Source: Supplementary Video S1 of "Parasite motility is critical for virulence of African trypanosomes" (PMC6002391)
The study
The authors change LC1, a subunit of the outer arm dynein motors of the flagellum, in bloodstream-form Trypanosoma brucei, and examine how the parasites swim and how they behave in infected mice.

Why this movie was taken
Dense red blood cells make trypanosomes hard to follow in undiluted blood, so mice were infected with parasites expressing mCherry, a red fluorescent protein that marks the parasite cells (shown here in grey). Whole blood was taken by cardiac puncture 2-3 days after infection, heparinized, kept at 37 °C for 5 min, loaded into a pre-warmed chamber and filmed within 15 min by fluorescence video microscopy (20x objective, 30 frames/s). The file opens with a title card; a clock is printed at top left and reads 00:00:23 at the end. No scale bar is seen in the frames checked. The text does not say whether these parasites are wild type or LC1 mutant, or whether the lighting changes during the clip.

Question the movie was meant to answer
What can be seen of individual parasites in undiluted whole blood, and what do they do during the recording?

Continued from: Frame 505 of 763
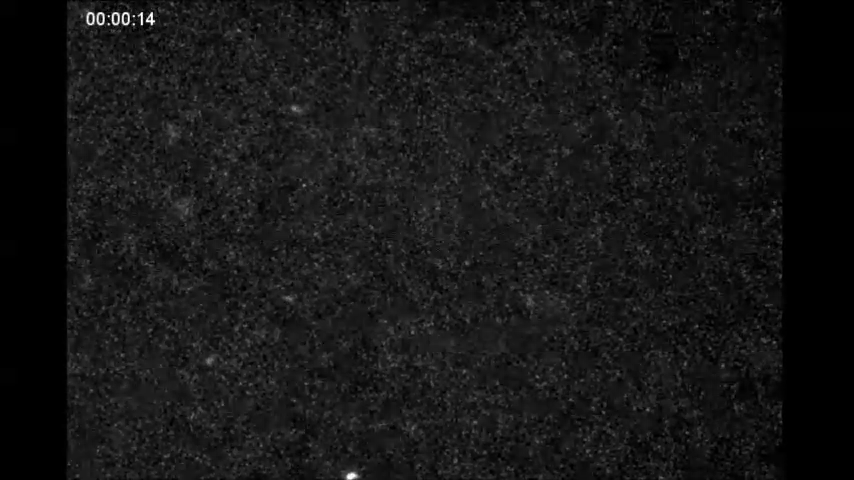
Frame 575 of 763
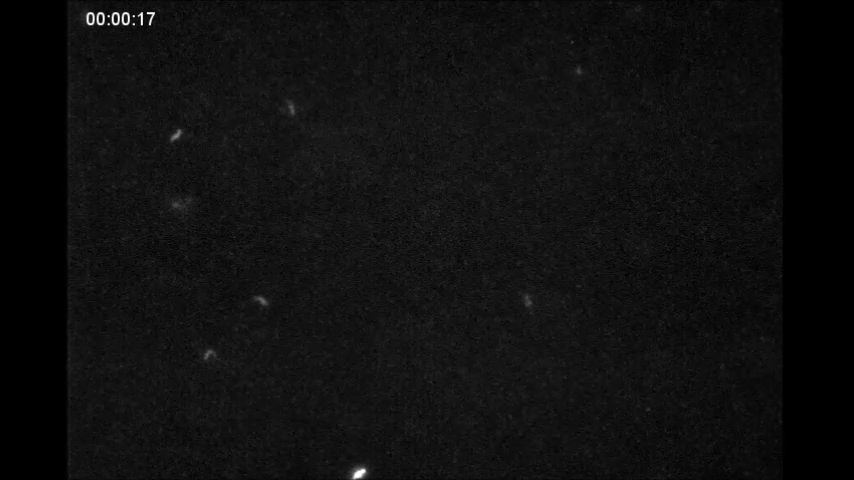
The parasites have come through the second bright spell still beating, and one now makes clear headway. The central cell advances steadily leftward by about one and a half visible body lengths in 2.3 s while rebending between slant, arch and hook. Its lower-left neighbour rebends just as often but gains almost no ground, and the red-cell grain remains almost still, so the advance is probably the cell's own propulsion rather than blood flow. Which end leads cannot be told.

The upper-left cell opens from a compact bright spot into a rod, then an arc and an S-like bend in place, as expected when flagellar waves deform the attached body. The bottom-edge cell also keeps rebending.

As the grain disappears, mCherry marks about eight cells, including a reshaping one right of centre and one at upper right. Their retained mCherry argues against lysis during the bright spells. The lower member of the pair does not reappear; it probably moved out of the focal depth, though loss of that one cell cannot be excluded. Travel clearly differs between cells, but genotype remains open.

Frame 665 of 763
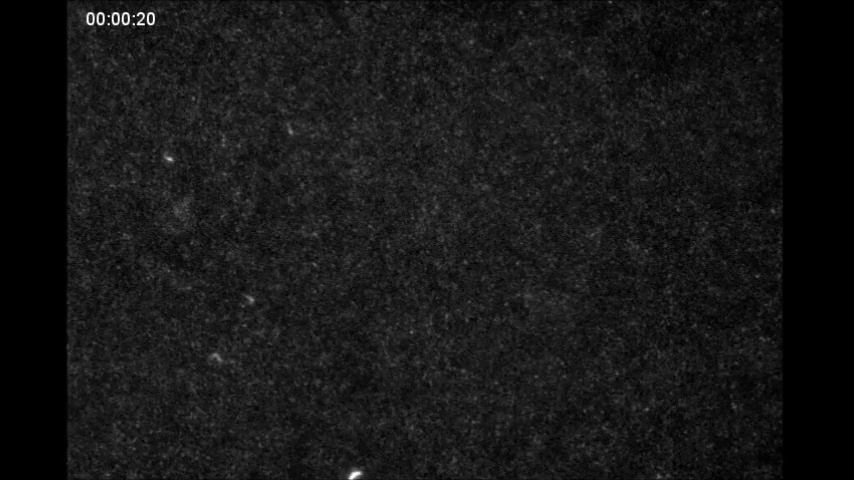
Two more parasites now make headway. Over 3 s, the upper-left cell, which also travelled early in the recording, moves steadily downfield by about one and a half visible body lengths. Its neighbour nearer the centre, the upper member of the former pair, stays put for a little over a second and then covers a similar distance the same way. Local drift cannot account for this: the red-cell pattern around them shifts by less than a tenth of a body length after the second bright spell, and not downfield. Self-propulsion is therefore much more likely. The central cell goes on leftward by just under a body length, and the lower-left cell is nearly stationary. Perhaps each moves when a gap opens between red cells, or when it switches to a more propulsive beat.

All of these cells keep rebending. The lower-left cell's arch inverts into a cup within about a second and later reverses back. A passing flagellar wave could flip the curvature, as could the curved body rolling about its long axis.

The grain rises a third time in the last second, hiding the parasites on the right where they lie, while the brighter cells remain visible. Travel thus varies between cells and over time, so one brief stall says little about an LC1 defect.

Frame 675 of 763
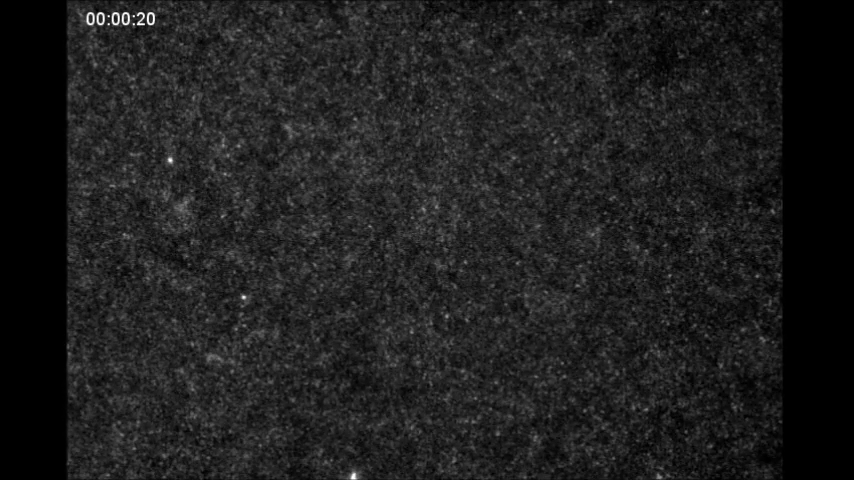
The parasites are still reshaping in place as the blood hides them for a third time. The upper-left cell collapses from a short, tilted rod to a compact bright spot within about 0.07 s, then stays compact for roughly a quarter of a second, as it also did when the grain first rose. At about 18 beats a second, known from other work (PMC3499580), that could span four or five beats, so a body turned end-on, still beating but with little visible bending, may fit better than a momentary fold. A real pause is also possible: T. brucei swimming among dense red cells can stop briefly because its flagellum stops beating, without an obvious obstacle (PMC4752354).

The central cell follows on its own schedule, passing from a hook through a near-upright form and a flat streak to a similar spot. Its shift of under a body length could be reorientation alone.

The bottom-edge cell swings from a slant to an upright nub. The lower-left arch flattens and fades where it lies, probably losing contrast rather than leaving.

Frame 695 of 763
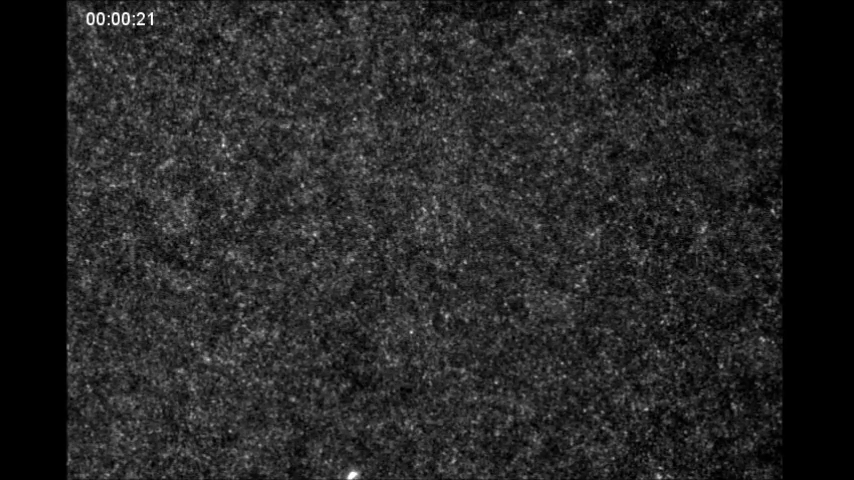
The parasites unfold or turn back from their compact forms, so these were passing postures rather than rounded, dying cells. Over about 0.67 s the upper-left cell opens within 0.1 s into a short upright form and ends as a faint slanted rod, still in place. The left-of-centre cell stays compact about 0.1 s longer, then loosens and is lost in the grain. Their separate timing fits each body bending or rolling under its own flagellum.

Opening also spreads a cell's mCherry over more area, so these two probably fade partly because of their own posture and not only because the background rises. The lower-left arch sharpens to a peak, then shrinks to a faint streak and spot, too weak to separate bending from grain.

The bottom-edge cell tilts from an upright nub to a broader slant, so it is still moving. Grains and patches hold position, giving no sign of bulk flow.

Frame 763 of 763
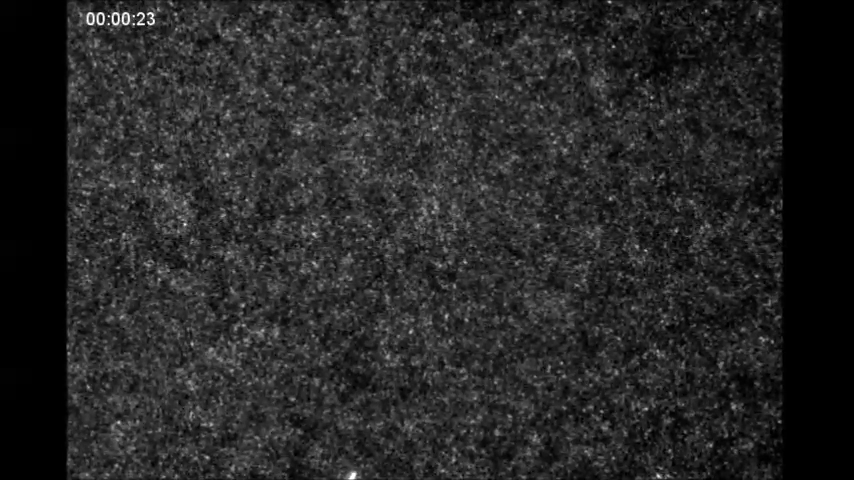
The parasite at the bottom edge is still beating as the recording ends, and it is the only one whose outline stays clear. Over about 2.3 s its visible part goes from a slant to an upright form, a thin sliver, a small arch and a slanted nub again, all in nearly the same place. Flagellar waves bending or rolling the attached body would do this, and its steady mCherry again argues against lysis.

Several of the others are still active within the grain. The upper-left cell persists as a weak spot that shifts and reshapes by less than a body length. Faint changes also continue to the end at the places of the central, lower-left and former upper pair cells, while stretches of blood without a parasite stay much steadier. Bending bodies explain this best, perhaps with some jostling of red cells, but beat and swimming cannot be measured. The cells on the right are too weak to judge. The grain pattern holds position, giving no sign of bulk flow.

Across the movie, vigorous reshaping with slow, intermittent travel shows that beating is poorly converted into progress here. Without a matched control, it cannot reveal genotype or an LC1 effect.

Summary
Bloodstream *T. brucei* probably swims by dynein-driven bending of a flagellum fixed along its body, so each beat deforms the whole cell. Cytoplasmic mCherry would report that deformation, but not the flagellum itself. From 0 to about 6.5 s on the clock, roughly ten scattered parasites rebent between arcs, hooks, rods and compact spots, each on its own schedule. Most moved about a body length or less; the upper-left cell covered more than two. A field-wide grain, probably red cells seen under added transmitted light, rose at about 7 s, fell to a steady half-strength from about 9 to 12 s, peaked again until about 15 s and returned from about 19 s to the end. Parasites reappeared near their earlier places, still reshaping and with mCherry retained; one member of a close pair did not return. From 15 to 17 s the central cell advanced about one and a half visible body lengths, and two others did so from 17 to 20 s, while a neighbour barely moved and the red-cell pattern stayed almost still. The bottom-edge cell kept rebending almost in place for 23 s.

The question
Partly answered. In undiluted blood, mCherry shows individual parasites as short bodies whose posture and displacement can be followed when the background is dark (frames 61–253 and 505–665), and several even at half-strength grain (frames 319–419). They rebend continually. Most make little headway, but some travel in bouts. In the strongest grain (frames 283–305, 433–489 and 695–763) only the bottom-edge cell keeps a clear outline, yet faint local changes during the second and third spells show that several hidden cells remain active. Flagella, wave direction, beat frequency and the leading end are not resolved. Cell identities across the bright spells rest on matching positions. Without a matched control, the movie shows neither genotype nor any LC1 effect.

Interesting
First, travel was slow and intermittent: one cell stayed put for over a second, then covered more than a body length. From other work, trypanosomes in infected mouse blood mostly swim persistently, and obstacles spaced like red cells speed them up, whereas tighter meshes favour reversed beating (PMC3499580). Parasites here may advance when gaps open, switch beating mode, or have weakened motors. I am confident of the bouts, because the red-cell pattern hardly drifted, but unsure of the cause. Tracking cells at different haematocrits, with fast imaging of the flagellum, would separate these.

Second, cells passed through compact forms, and the upper-left cell held its form for a quarter of a second or more, twice (frames 259–277 and 667–675). This could be an end-on turn, a fold or a brief pause in beating; reopening argues against damage. I am confident the form is reversible, but not which posture it is. Fast volumetric imaging with a flagellar label would tell.

Third, the bottom-edge cell reshaped for 23 s with only about one and a half body lengths of slow back-and-forth shift. It may be trapped among red cells, stuck to the chamber or poorly propulsive. Confidence in the cause is low, since much of it lies out of view. Imaging whole cells with labelled red cells, in non-stick chambers, comparing wild type with LC1 mutant, would test this.

